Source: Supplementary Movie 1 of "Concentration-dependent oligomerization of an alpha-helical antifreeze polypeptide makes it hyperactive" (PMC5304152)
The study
The authors purify a 40-residue, alanine-rich type I antifreeze protein (bpAFP) from the muscle of a flounder, the barfin plaice (Liposetta pinnifasciata), also make a recombinant version (rbpAFP), and test how it binds ice and affects ice growth. No cells are filmed.

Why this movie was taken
It is part of the ice-growth tests. A small drop (0.8 µL) of rbpAFP solution is frozen on a temperature-controlled microscope stage, melted back to a single seed ice crystal, then cooled until the crystal can no longer be held in check and grows suddenly. Greyscale light microscopy, no fluorescent marker. Two clips of about 6 s run one after the other: first 5 mg/mL rbpAFP, then 150 mg/mL. The c-axis is the long axis of the bipyramid-shaped seed crystal. The icons at the right and the cut-off text at the bottom are screen overlay. No scale bar or readable clock; whether playback is real time is not stated.

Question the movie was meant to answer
How, and in which direction relative to the c-axis, does the ice crystal grow at each protein concentration once its growth is no longer held back?

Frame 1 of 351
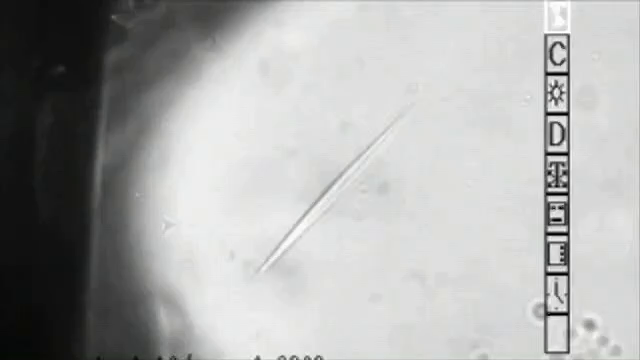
The system is a single ice crystal in supercooled water, with its surface under the control of rbpAFP, a short, alanine-rich type I antifreeze protein. In flounders, such proteins keep tiny ice crystals in the body fluids from enlarging. Work on related type I proteins shows a mostly helical molecule whose flat, alanine- and threonine-containing face docks onto particular ice planes. Ice can then advance only by bulging between bound molecules, and that curvature lowers its local freezing point. The crystal is therefore held over a window of temperatures below its melting point (thermal hysteresis), until deeper cooling overcomes the block.

The experiment asks where that block fails first at 5 mg/mL: at the tips, along the c-axis, or on the flanks, across it.

The seed still appears intact and surrounded by liquid: a slender spindle tapering to a point at each end, visible because ice and solution refract light differently, with no branches or spreading front. Ice without antifreeze protein usually grows as a rounded disc, so this elongated form suggests that rbpAFP has already bound and shaped its inclined faces, leaving little or no flat basal surface at the tips. One frame cannot establish that growth is fully arrested.

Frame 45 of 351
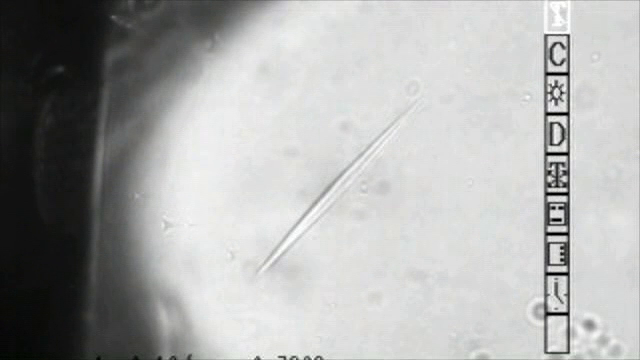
RbpAFP is still holding the crystal. Over about 1.5 s of playback, the spindle keeps its straight flanks and pointed ends, with no side branches and no front moving into the surrounding liquid. One tip can be followed slightly farther than at the start, but nearly all of that difference appears as the soft opening image sharpens. It then stays put, so I would not count it as growth along the c-axis.

This supports the arrest that a single frame could not establish, at least at this resolution and over this short time. If the stage is already cooling, as the protocol implies, the liquid is becoming more supercooled while the ice stays the same size. Bound protein is then probably forcing the ice surface to curve more strongly between anchoring points, offsetting the growing drive to freeze. Neither tips nor flanks have yet shown themselves to be the weak point.

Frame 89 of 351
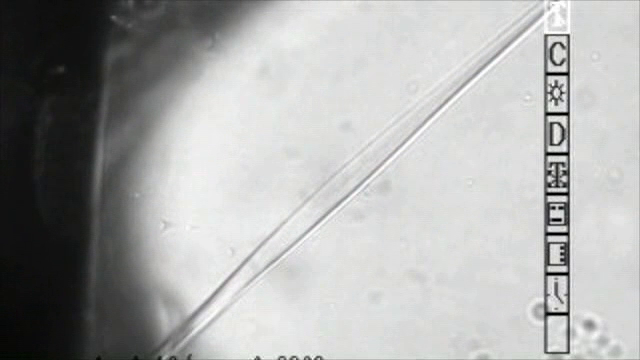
The antifreeze block has failed at the tips, and at 5 mg/mL the ice bursts along its c-axis. One tip creeps forward first, and the other follows about 0.1 s of playback later. Both then shoot outward in opposite directions, nearly doubling the visible length in about a quarter-second before leaving the field. The flanks yield far less: the seed's middle thickens by roughly half during the burst, and the needle then widens slowly into a smooth, side-branch-free blade. The needle also swings sideways as a whole, so a shift of one flank is not by itself growth.

Bursts from the tips are usual for moderately active fish proteins, which protect prism or pyramidal planes better than the basal plane (PMC3481565). The tips need not be bare, however: fluorescent antifreeze protein from this same species covered a whole ice crystal at only 0.1 mg/mL (PMC7175324). rbpAFP may therefore reach the tips here, but too sparsely or slowly to hold them, and fresh ice there may outrun adsorption. The slow widening suggests partial restraint of the flanks, although released heat could also slow it. Hyperactive antifreeze proteins, by contrast, typically give bursts perpendicular to the c-axis (PMC3481565).

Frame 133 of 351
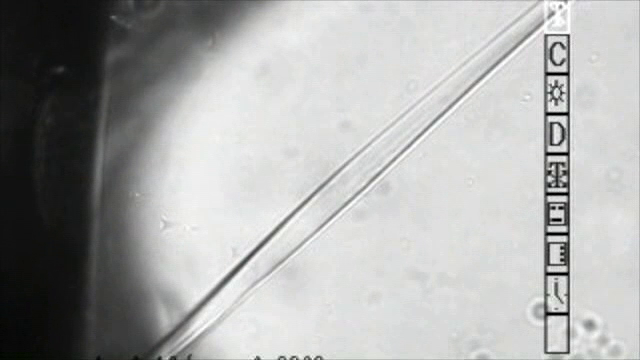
The flanks now yield only gradually, and very unequally, after the sudden failure at the tips. Over about 1.5 s of playback, the ice blade widens by about a quarter, fairly evenly along its length, but nearly all of the gain comes from one flank moving outward. The opposite flank hardly shifts, except close to the drop's dark edge, and darkens progressively instead. Both flanks stay smooth, with no branches or second burst. Growth at the tips can no longer be followed because both lie outside the field.

In supercooled water without antifreeze protein, ice normally advances much faster across the c-axis than along it. This crystal does the reverse, so released heat alone is a weak explanation for the slow flanks. More likely, rbpAFP still anchors much of the side surface, letting ice creep sideways where coverage is incomplete, while heat release and local protein build-up add drag. The still flank may be better covered, or it may border warmer or more protein-rich liquid. Its darkening probably reflects the crystal thickening in depth, so that side may be growing where its outline cannot show it, but a slight tilt could do the same.

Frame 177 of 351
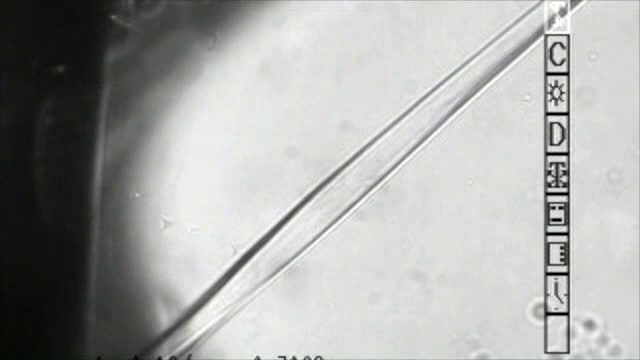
The rbpAFP-bound flanks are still giving way slowly and on one side: the blade widens by about another fifth over 1.5 s or so of playback, continuously and without a second burst. The same flank as before does nearly all the moving, while the opposite one stays almost in place. A slight kink in the advancing flank, toward the drop's dark edge, shifts along the blade as ice fills in beside it. No branches break through.

The shaded bands along the flanks also broaden, on one side near the drop's edge and on the opposite side toward the other end. They probably mark sloping ice faces that bend light more as the crystal deepens, although tilt or a slight twist remains possible.

Bound protein probably still covers enough of these faces to slow sideways growth without stopping it, and the persistent lopsidedness suggests that the two flanks differ in coverage, orientation or surrounding liquid. At 5 mg/mL, then, failure remains strongly directional, along the c-axis. For a fish, such failure would be dangerous: in other work, the sharp ice crystals shaped by antifreeze proteins can pierce cell membranes (PMC5688100).

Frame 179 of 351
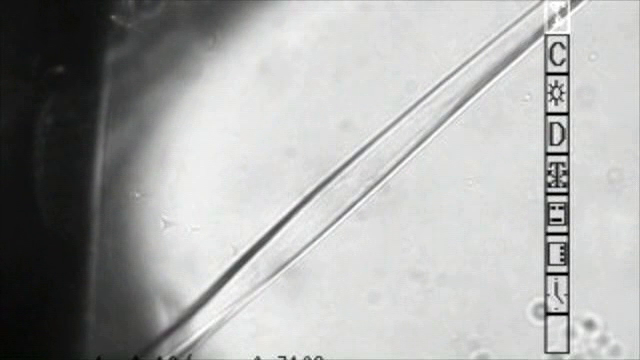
The crystal does not visibly change over these two frames, about 0.07 s of playback: both flanks of the blade keep their positions, and the slight differences in shading are no larger than flicker between neighbouring frames.

So brief a pause cannot show that rbpAFP has stopped the flanks again, because the slow widening seen earlier would be too small to detect here. It does rule out a sudden sideways burst in this interval. During the earlier escape, the tips advanced far enough within a few frames to be obvious, so the flanks remain much slower than the tips were. That fits rbpAFP still covering much of the side surface, although heat released by freezing may have reduced the supercooling and could contribute to the calm.

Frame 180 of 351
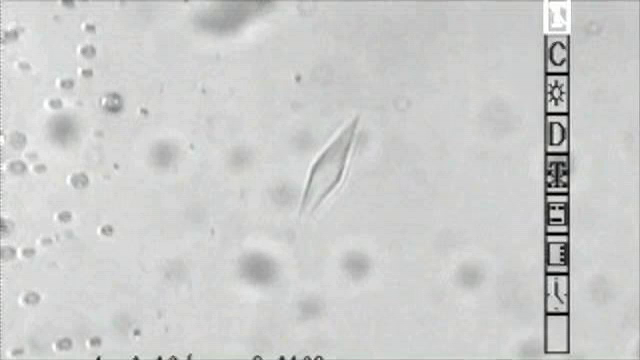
A different ice crystal is now under rbpAFP's control: the recording cuts to the second clip, at 150 mg/mL, so the blade did not shrink back into a seed. The new crystal is a compact bipyramid, with straight inclined faces meeting at a distinct waist and tapering along the c-axis, and liquid still surrounds it. This faceted shape suggests that rbpAFP has again bound the inclined planes, though one frame cannot show that growth is arrested.

Thirty times more protein is available here, roughly 40 mM against just over 1 mM for a peptide of this size. Fresh ice should therefore be covered faster and bound molecules should sit closer together, so the surface probably withstands deeper supercooling before it fails. The question is whether denser coverage also protects the tips, which gave way first at 5 mg/mL. If it does, the eventual burst could take another direction.

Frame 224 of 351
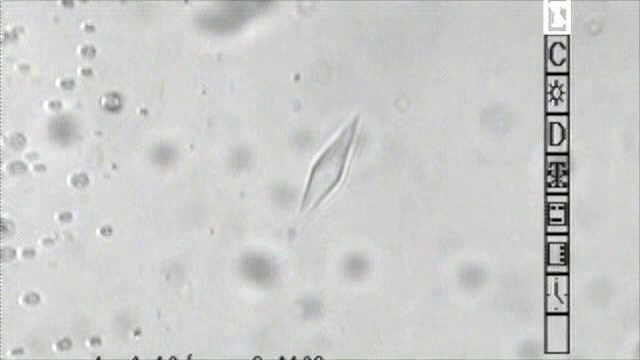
At 150 mg/mL, rbpAFP holds this crystal in check: over about 1.5 s of playback the bipyramid keeps its length, its waist and its straight inclined faces, and neither tips nor flanks release a front into the liquid. This supports the arrest that the first frame of the clip could not establish, within what this resolution can show.

The one gradual change is a faint spot that darkens just beyond one tip, roughly in line with the c-axis. It has no clear connection to the crystal, so it is probably a particle coming into focus, but ice starting to extend from that tip out of the focal plane cannot be excluded.

If the stage is cooling, bound protein is probably offsetting a rising drive to freeze by keeping the ice between anchoring points curved. The 5 mg/mL crystal also stayed still before bursting, so this calm does not yet show that denser coverage protects the tips better.

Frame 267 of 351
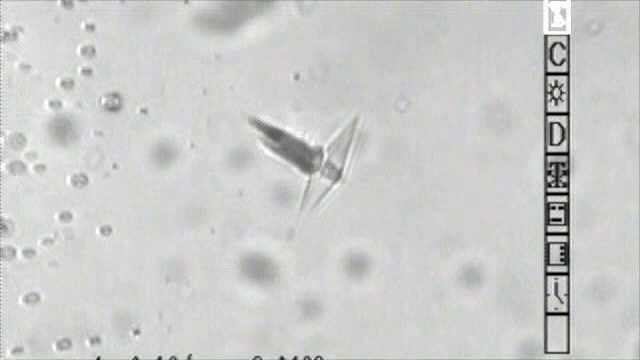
At 150 mg/mL, the block fails at the waist instead of the tips, and ice bursts out across the c-axis. The bipyramid stays unchanged for more than a second of playback. A small breach then opens in its outline at one corner of the waist, and within about a quarter-second throws out a branch almost perpendicular to the long axis, about 0.7 of the seed's length. The branch projects from only one side, but in the last two frames a rough band also runs from its base across the seed's face to the opposite corner of the waist. Both tips and most of the inclined faces keep their outlines, so rbpAFP probably still holds them.

Denser protein has probably protected the tips, leaving the waist, where opposing pyramidal faces meet, as the weak point. Once free, ice can follow its naturally faster direction, across the c-axis. This resembles bursts with hyperactive antifreeze proteins, which bind the basal plane (PMC3481565), but growth direction alone does not prove such binding. The branch's dark, split end suggests rough, multi-pronged ice that scatters light, probably trapping solution.

The spot beyond one tip never joined the crystal, supporting a particle rather than ice.

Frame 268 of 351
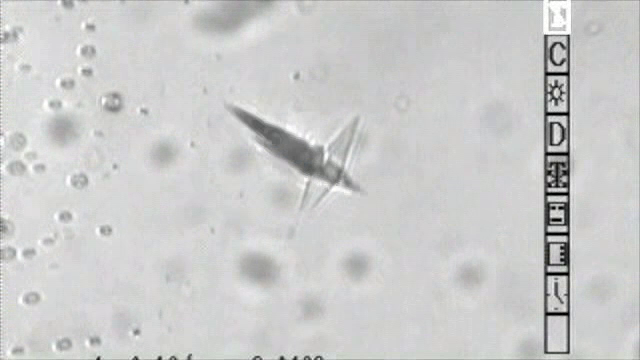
Ice now emerges on the opposite side of the waist too, so at 150 mg/mL it escapes both ways across the c-axis. Within one frame, about 0.03 s of playback, a short dark spike appears in line with the first branch, just where the rough band crossing the seed's face had reached its edge. The first branch lengthens by roughly a third, and both fronts advance about a fifth of the seed's length.

A second, independent failure is therefore not needed: the new ice has probably spread around the waist from the first breach, as one sheet lying across c, and simply reached the far side later. A separate failure of the same weak zone cannot be excluded. Either way, growth probably follows ice's a-axes, though the lattice orientation cannot be read directly.

The first branch's split end resolves into one leading point, with the other prong left behind. The leader probably reaches colder, less protein-enriched liquid, while its neighbour sits in released heat and rejected protein. The bipyramid's tips still do not advance, so rbpAFP probably keeps protecting them.

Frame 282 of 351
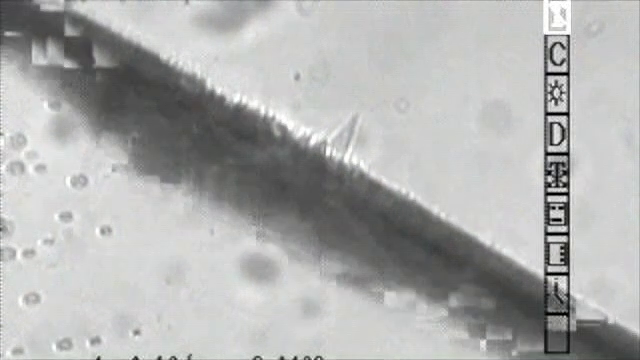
At 150 mg/mL, the ice that escaped at the waist becomes one runaway burst across the c-axis. Both fronts race away from the seed, stretching the new ice roughly fourfold, to about five seed lengths, in about a quarter-second of playback before leaving the field; the first front nearly doubles its speed on the way. The seed's one visible tip still projects unchanged, so rbpAFP probably continues to protect it; the other tip is hidden behind new ice.

This reverses the c-axis escape at 5 mg/mL. Dense protein probably blocks the pyramidal faces and tips, so ice escapes at the waist and grows along its naturally fast a-axes. Stronger arrest would also let the drop supercool further before failure. With other antifreeze proteins, deep supercooling gives explosive, branching growth and shallow supercooling slower, smoother growth (PMC3481565), which could explain why this ice is dark and rough where the earlier blade was smooth.

The mass also widens, mostly toward the hidden tip, while the opposite edge stays nearly straight, with a fine, toothed fringe. That lopsidedness could be a plate spreading through the drop's depth, seen obliquely, or genuine growth along c on one side; blocky compression blurs that margin.

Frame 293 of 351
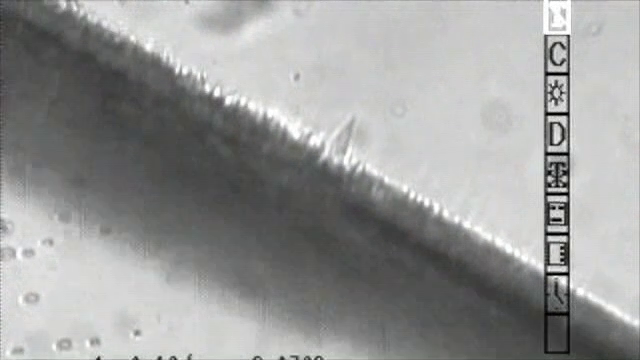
At 150 mg/mL, the escaped ice keeps spreading, but now mainly on the side of the hidden tip. Over about 0.4 s of playback, the dark mass becomes roughly half again to twice as wide, steadily and far more slowly than the fronts raced out across the c-axis. The opposite edge barely moves: its toothed fringe thickens only slightly around the base of the seed's visible tip, which stays pointed. rbpAFP therefore probably still limits growth along the c-axis there.

With the compression blocks gone, the spreading margin proves soft and graded. Particles beneath or above it fade from view without being pushed aside, one or two remaining faintly visible. That favours a plate spreading obliquely through the drop's depth, out of focus and perhaps confined on one side by a drop surface. Genuine c-axis growth on the hidden side remains possible. The persistent fringe probably marks fine ice projections separated by protein-rich liquid, where rejected rbpAFP would hinder further advance.

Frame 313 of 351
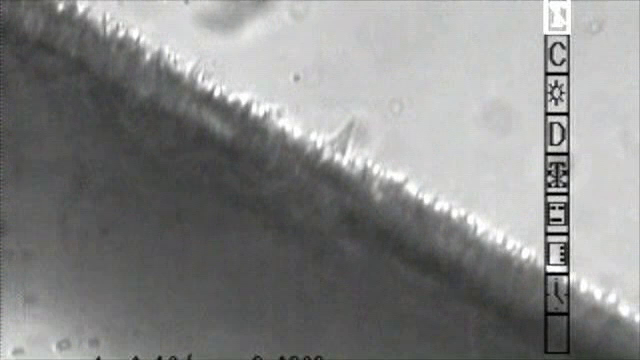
The new ice at 150 mg/mL is now creeping forward on both sides, though very unequally. Over about 0.7 s of playback, the broad, shaded side spreads steadily over the hidden tip's side until little clear liquid remains there, while the toothed edge advances only a small fraction of that distance. Its teeth grow longer and coarser, and they bury the base of the seed's visible tip.

The tip's apex does not advance. It shifts very slightly toward the new ice, but so does a particle just beyond it, while particles farther off stay put, so this is a small local displacement rather than growth or melting. rbpAFP therefore probably still pins this old, well-covered surface. The fresh ice beside it, formed too fast to be fully coated, can inch along the c-axis as separate projections. Protein rejected into the gaps between them, along with released heat, probably keeps that advance slow.

On the broad side, particles again dim in place before vanishing, with a soft margin passing over them. This still favours a plate spreading obliquely, out of focus, so its apparent speed should not be read as a c-axis growth rate.

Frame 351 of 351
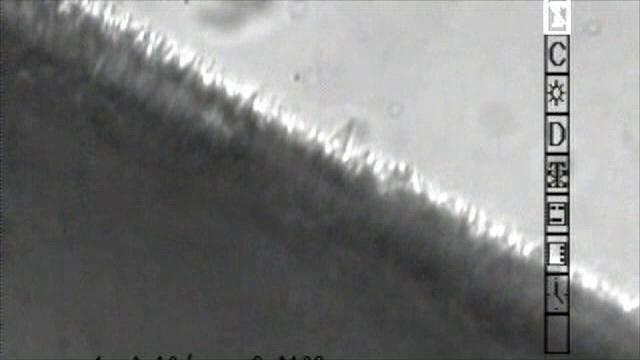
At 150 mg/mL, the new ice fills the last clear corner on the hidden tip's side while still only creeping on the toothed side. Over about 1.3 s of playback, the soft shade covers that corner within roughly the first half-second and then darkens only slightly, as expected if ice is now present across it and thickening in depth.

The teeth coarsen and inch outward along the c-axis, leaving only about half of that end of the seed clear of new ice. The apex holds its place, so rbpAFP has probably kept it from advancing throughout the burst. Particles ahead of the teeth stay put, so the slow margin is not explained by drift of the drop. Protein rejected between the teeth and released heat probably still brake it.

The two crystals thus escape differently: along c at 5 mg/mL, across it at 150 mg/mL. Antifreeze protein from this species already binds the whole ice surface at 0.1 mg/mL in other work (PMC7175324), so the switch probably reflects denser or faster coverage of the tips, or possibly peptides associating, more than first access to them. Deeper supercooling before failure could contribute. Direction alone cannot separate these or prove basal-plane binding, and each clip shows one crystal.

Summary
RbpAFP holds a seed ice crystal in supercooled water, probably by binding its inclined faces and forcing ice to bulge between anchored molecules, until the drive to freeze breaks the block. Times are playback times.

At 5 mg/mL, a slender spindle stays unchanged for about 1.7 s (frames 1–51). Both tips then shoot out along the c-axis and leave the field by about 2.2 s (frame 66). The seed's middle thickens by about half during this burst. Afterwards the blade widens slowly, almost entirely through one flank, until the clip ends near 6 s, so protein probably still restrains the sides.

At 150 mg/mL (from frame 180), a compact bipyramid holds for more than 2.5 s. Near 8.7 s (frame 261) ice breaches one corner of the waist, crosses the seed's face and emerges on the other side by 8.9 s (frames 266–268). Both fronts cross the field by about 9.4 s (frame 282). The new ice then spreads broadly on one side and creeps forward as teeth on the other until 11.7 s, while the seed's visible tip does not advance.

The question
Once released, the 5 mg/mL crystal grows along the c-axis, from both tips, as a smooth, unbranched needle that slowly widens (frames 52–66 for the burst, to 179 for the widening). The 150 mg/mL crystal grows across the c-axis, both ways from its waist, as dark, rough ice (frames 261–282), with slower, lopsided spreading afterwards (frames 293–351).

The movie answers the direction of the initial burst clearly for these two crystals. It answers the mechanism only partly: protection of the tips at high concentration fits basal-plane binding but does not prove it. In other work, antifreeze protein from this species binds only pyramidal planes at 0.01 mg/mL but the whole ice surface by 0.1 mg/mL (PMC7175324), below both doses here, so density or speed of coverage may matter more than access. One crystal per concentration, unknown temperatures and uncertain playback speed leave reproducibility and true growth rates open.

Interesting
1. The seeds differ before bursting: a long spindle at 5 mg/mL, a stout bipyramid at 150 mg/mL. Moderately active proteins let ice grow along c until the basal plane vanishes, at a rate set partly by concentration (PMC3481565), so sparse coverage may have allowed more of this. The difference is clear; the cause is uncertain, as tilt or seed history could contribute. Test: measure aspect ratios of many seeds across concentrations and holding times.

2. One corner of the waist fails first, and the new ice crosses the seed's face before emerging opposite (frames 261–268). A single breach spreading around the waist fits better than two separate failures. Fairly sure of the order, less of why the waist is weak. Test: high-speed imaging of many crystals, with fluorescently labelled rbpAFP mapping coverage at the waist.

3. The 5 mg/mL blade widens by nearly half between frames 89 and 177, almost all through one flank, while the other stays put and darkens. Sure of the asymmetry; unequal coverage, crystal tilt or uneven heat flow could cause it. Test: labelled protein on both flanks, with the crystal viewed from two angles.

4. The old tip stays pinned while new ice beside it creeps forward as coarsening teeth (frames 282–351). Ice formed too fast to be coated may be restrained by protein rejected between teeth. Pinning is fairly sure; the trapped protein is a guess. Test: image labelled protein between teeth, and compare with an inactive mutant at equal concentration.

